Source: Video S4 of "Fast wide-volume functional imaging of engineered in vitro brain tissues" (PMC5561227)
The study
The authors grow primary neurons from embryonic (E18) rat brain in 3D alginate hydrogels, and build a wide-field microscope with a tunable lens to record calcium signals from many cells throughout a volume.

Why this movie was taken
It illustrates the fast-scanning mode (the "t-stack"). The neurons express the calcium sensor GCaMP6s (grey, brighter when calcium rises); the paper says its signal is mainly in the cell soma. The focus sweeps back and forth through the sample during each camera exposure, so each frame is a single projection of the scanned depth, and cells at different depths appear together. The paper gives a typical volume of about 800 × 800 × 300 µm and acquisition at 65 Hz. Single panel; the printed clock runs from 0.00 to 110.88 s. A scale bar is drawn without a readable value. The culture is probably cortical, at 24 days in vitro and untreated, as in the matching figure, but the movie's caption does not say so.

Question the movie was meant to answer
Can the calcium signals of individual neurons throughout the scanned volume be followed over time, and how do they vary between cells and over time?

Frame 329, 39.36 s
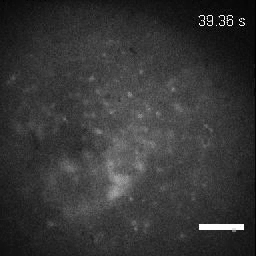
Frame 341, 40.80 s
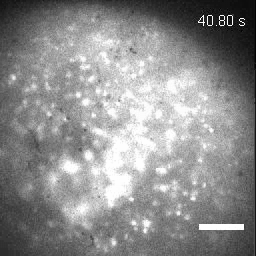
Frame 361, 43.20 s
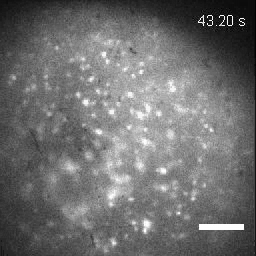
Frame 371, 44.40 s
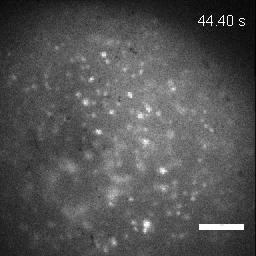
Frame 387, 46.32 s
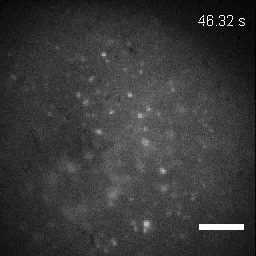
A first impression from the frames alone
One outsized burst, nearly six times the others, with a climb of about a second and a plateau of about a second. Frames show calcium rising across the whole culture from about 39.4 s, staying near maximum from about 40.3 to 41.8 s, and needing several seconds to clear. No intermediate sizes lead up to it and nothing like it recurs in 111 s. The display clips, so the true ratio is larger. Ordinary bursts here last one to two seconds, so this looks like a separate sustained state, not the tail of one size distribution. Inference: recurrent excitation passed a second threshold, for example NMDA-receptor-driven or depolarised persistent firing, or brief failure of inhibition. Near-simultaneous rise across the field argues against a glial wave or slow spreading depolarisation.

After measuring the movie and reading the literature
Giant culture-wide burst is one of a series
Midway through the movie nearly every neuron lights up together in one burst about six times larger than the bursts before it, but the paper's own figures show this same culture doing this about nine times in ten minutes, between many small bursts.

No test of cause is possible here: there are no drugs, electrodes or long raw recordings. What can be settled is whether the giant burst is real and whether it is unusual.

It is real. One of 26 detected peaks in the movie stands far above the rest. At about 39.2 s the culture begins to brighten; it peaks at 41.3 s and clears over about eight seconds. The field mean rises 104 grey levels; the other 25 peaks rise 1.6-18.3, the four largest single ones 16-18, a factor of about six. Pixels that stay below the display limit give nearly the same factor and width. The top is a slowing climb rather than a true plateau, above 90% of peak for 2.2-2.4 s against 0.7-1.0 s in ordinary bursts. With an assumed sensor decay of 1-2 s the drive lasts 2.6-4.1 s against 1.0-1.4 s, strongest at the start and then declining.

It is not a lamp, gain or focus change: places brighten by different factors, the rise starts in a lower-central patch and reaches the edge about 0.3 s later, local peak times differ, and the picture does not move. Among 243 spots, chosen during this event and so favouring it, about 95% respond in it and 55% in the averaged ordinary bursts. Afterwards the culture is nearly silent for about 20 s. The baseline stays lower to the end, which bleaching could partly explain.

What fails is the impression of a single exceptional event. Fig 2 shows the same field, identifiable by a hairline, dark specks and cells. Fig 2e has eight giant peaks of similar height in about 480 s with small events between; Fig 4a shows the same pattern with nine, and Fig 5b shows them across about 500 cells. The text describes "high-intensity peaks interspersed with small fluctuation events". Movie S2 has two giants among seven small events, but they last 27-32 s by its clock, so this is weaker support.

The reader's idea of two kinds of burst is reasonable but not proved: peaks in the figures cluster by eye, and one giant in the movie cannot test a distribution. Two transient classes were already described in 3D hippocampal cultures (PMC4939604). NMDA-maintained firing fits known cortical bursts (PMC6742722) but is untested here, as is failure of inhibition. A glial wave or spreading depolarisation is unlikely given sub-second spread and quick clearing. I score it low: real, well described, and already plotted by the authors.

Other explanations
1. Lamp, gain or display change. For: whole field brightens, including the dark corner (11.9 to 22.7). Against: pixel ratios at peak 1.9-4.3, staggered onset and local peak times from 40.1 to 43.9 s, smooth fall; recurs in Fig 2e. The corner glow fits scattered light. About 2%.
2. Focus or sample movement. Against: shift 0-0.2 px. <1%.
3. Broad top from GCaMP or 8-bit saturation. For: the bright patch flattens. Against for 8-bit: unclipped pixels give nearly the same width. Indicator non-linearity is untested and may stretch ratio and width; about 25% that it matters.
4. Glial wave or spreading depolarisation. Against: field engaged in about 0.3 s, cleared in about 8 s, small bursts back by about 72 s. The quiet period afterwards is weakly in favour. <3%.
5. One continuous size distribution. For: small bursts range 1.6-18, only one giant in the movie. Against: gap 18.3-103.6 here; peaks in Figs 2e and 4a cluster near one height. About 35-40%.

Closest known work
PMC5561227 (source, opened): plots the same events in the same culture; does not discuss giants as a class or their cause.
Nearest other: PMC4939604 (opened): 3D graphene-foam hippocampal cultures, amplitude histograms with two well-separated peaks, large synchronous transients (mean interval 31.7 s) among small ones. Differs: hippocampal; small transients poorly correlated, while small bursts here are seen across the field.
PMC6742722 (opened): rat cortical bursts are initiated by AMPA and maintained by NMDA receptors, shaped by GABA-A; supports plausibility only.
PMC7573570 (opened): longer bursts in 3D than 2D. PMC5220075 (opened): no match for amplitude terms.
PMC3795681, PMC5802926, PMC1857824: abstracts only.
Left as new: only the quantification of one event (longer inferred drive, onset spread, quiet spell); nothing of principle.

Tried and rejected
Duplicate frames: none. Clipping as source of size or width: rejected on unclipped pixels. Movement: rejected. Uniform gain change: rejected by unequal ratios. "Nothing like it recurs" holds for the 111 s clip but not the full recording. Scale-bar measurement failed, not used. Not done: onset order in ordinary bursts, digitising figure traces, per-cell decay rates.

